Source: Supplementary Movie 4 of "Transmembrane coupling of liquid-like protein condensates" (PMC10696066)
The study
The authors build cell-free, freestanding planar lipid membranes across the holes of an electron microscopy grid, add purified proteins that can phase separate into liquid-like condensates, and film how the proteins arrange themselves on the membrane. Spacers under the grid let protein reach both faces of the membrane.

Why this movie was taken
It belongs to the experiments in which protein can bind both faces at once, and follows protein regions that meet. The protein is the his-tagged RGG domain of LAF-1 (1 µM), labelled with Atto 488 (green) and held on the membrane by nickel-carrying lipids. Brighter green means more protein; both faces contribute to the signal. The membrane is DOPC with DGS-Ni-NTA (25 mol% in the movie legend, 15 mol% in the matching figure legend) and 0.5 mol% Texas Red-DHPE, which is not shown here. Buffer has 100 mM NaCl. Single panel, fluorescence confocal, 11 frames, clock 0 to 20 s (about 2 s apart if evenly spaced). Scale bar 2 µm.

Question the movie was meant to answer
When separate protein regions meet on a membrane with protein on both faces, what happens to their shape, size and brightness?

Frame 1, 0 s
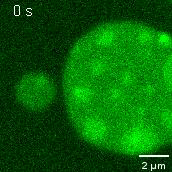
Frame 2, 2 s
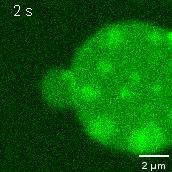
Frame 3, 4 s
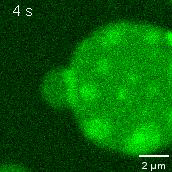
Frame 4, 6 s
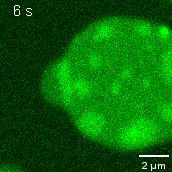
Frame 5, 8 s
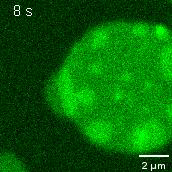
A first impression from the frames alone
The interior patches keep their mutual positions almost like a rigid constellation for 20 s. Seen: four small interior patches can be followed throughout. Judged by eye on the contact sheets, their separations change by only about 0.3 µm or less while the large region moves by more than 1 µm and turns. Established: micrometre domains in a simple fluid membrane usually wander micrometres in this time. Inference: the patches seem strongly held to the large layer, by drag through the bilayer, by a viscous or partly gelled layer, or by pinning sites. This contrasts with the newcomer, which slipped micrometres across the same large layer. Slip may therefore require a driving force, or inner patches may differ from newcomers.

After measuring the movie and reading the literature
Bright patches stay nearly locked inside one layer
In one film of one protein-covered membrane region, seven of eight tracked bright patches kept their mutual positions to within about a tenth of a micrometre for 20 s while the region moved and turned, whereas protein patches on less covered membrane in another film of the study wandered micrometres in seconds.

What is missing comes first. The cause would need a size-matched comparison on the same sample, bleached marks in the layer, or a direct viscosity measurement. None can be made from these files; no Movie 2 domain below 0.8 µm radius could be tracked. What follows is one region in one movie for 20 s.

Eight bright patches can be followed through all 11 frames, four interior and four larger ones. The set moves about 1.8 µm and turns about 9 deg. With rigid motion removed, positions scatter by only 0.04-0.10 µm per frame, close to the typical fitting error. Seven of eight patches fit this. The eighth, the inner patch A, drifts about 0.38 µm in one direction, mostly after 8 s. It may be pushed by the coupling event, but that is inference. The first reader's limit of 0.3 µm therefore fails for one of the four inner patches.

For the seven, relative diffusion is about 1e-4 µm2/s, 0.3-3e-4 depending on the window. As a test that the method sees motion, I applied the same estimator to 31 groups of seven domains in Movie 2. All 31 scattered more (0.20 µm at least, median 0.68, against 0.05-0.064) and median D was 0.057 µm2/s; pairs gave about 0.09. The ratio is some hundreds. Against an exact figure: Movie 2 has a different stated composition, larger domains, wider groups, noisy single-group values including a negative one, and some sign of flow or attraction among its smallest domains. Movie 3 supports slow patch motion only weakly: three patches, 0.23-0.37 µm per 10 s, with larger steps near fusions.

Outside pinning is excluded, as the set moves and turns. A firm gel is unlikely, as regions round up, patches fuse and protein FRAP recovers to 79%. Viscous drag by the liquid protein layer is my preferred cause, because lipids are slowed only about two-fold. It is not shown: the displacement curves flatten, so confinement or weak elasticity remains open. The newcomer's 1.3 µm slip fits drag under a weak driving force, also inferred.

Figs 1, 3, 4 and 5 were viewed. They show the patches and reduced fluidity but no patch tracking, and a reviewer called viscosity differences expected. Mobility limited by a viscous matrix is known for lipid domains (PMC6023006). What remains new is the measured near-rigidity in this one protein layer, so the finding is a new case of a known kind.

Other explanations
(1) Trapping, elasticity or mutual repulsion giving confined rather than slow-diffusing patches, about 20%: FOR, the relative displacement curve of all seven flattens with time (0.0060 at 2 s to 0.0133 at 16 s) and inner pairs BC and BD fall back at long lags; 11 frames cannot separate confinement from noise plus slow diffusion. AGAINST, A drifts. (2) Gel-like layer or weak network, about 10%: AGAINST, region rounds up, the patch by the newcomer merges with the coupled band, Movie 3 patches fuse, FRAP recovers 79%; FOR, 21% immobile. (3) Pinning to the outside is excluded because the set moves and turns; sites moving with the layer, about 7%, not excluded. (4) Artefact about 1%: frames distinct, newcomer moves in the same frames. (5) The contrast is exaggerated because Movie 2 contains flow or shear: partly open. Linear growth of squared displacement fits diffusion, and the value is near a water-drag limit of about 0.15 µm2/s for 1.9 µm radius (computed from the model class reviewed in PMC6023006), but for 0.8-1.2 µm domains apparent D rises with lag (0.155 to 0.228), which suggests some flow, attraction before fusion or linking errors. This could lower the ratio by a small factor, not remove it.

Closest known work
Nearest opened: PMC6023006 (Block 2018 review, passages), summarising Cicuta, Keller and Veatch 2007 (not opened): lipid domains in fluid DOPC-rich membrane diffuse as 1/R, while a DPPC-rich matrix can be up to three orders of magnitude more viscous. Same: domain mobility set by the matrix. Different: here the matrix is a protein condensate layer on a DOPC membrane and the motion is seen in one region only. PMC10696066 (source, opened): reduced lipid mobility and slower fusion relaxation, no patch tracking found. PMC7198703 and PMC11648614: search results only, not opened. Nine searches gave no tracking of coupled patches inside a condensate layer. Left as new: the measured near-rigidity of 7 of 8 patches and the mismatch between molecular mobility (about 2-fold) and patch mobility (hundreds-fold).

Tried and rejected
Free-width Gaussian fits with tilted background were unstable, replaced by fixed-width fits. Movie 3 thresholds joined neighbouring patches, replaced by peak-weighted centroids, whose window can bias close pairs. Newcomer segmentation in the stabilised stack found no disc, replaced by edge profiles. Movie 5 patches joined under threshold, so rigidity could not be measured. A size-matched Movie 2 control below 0.8 µm radius gave no tracks. The earlier claim of 500-1000-fold was narrowed to roughly 200-900 after the like-for-like control and 10 s windows.

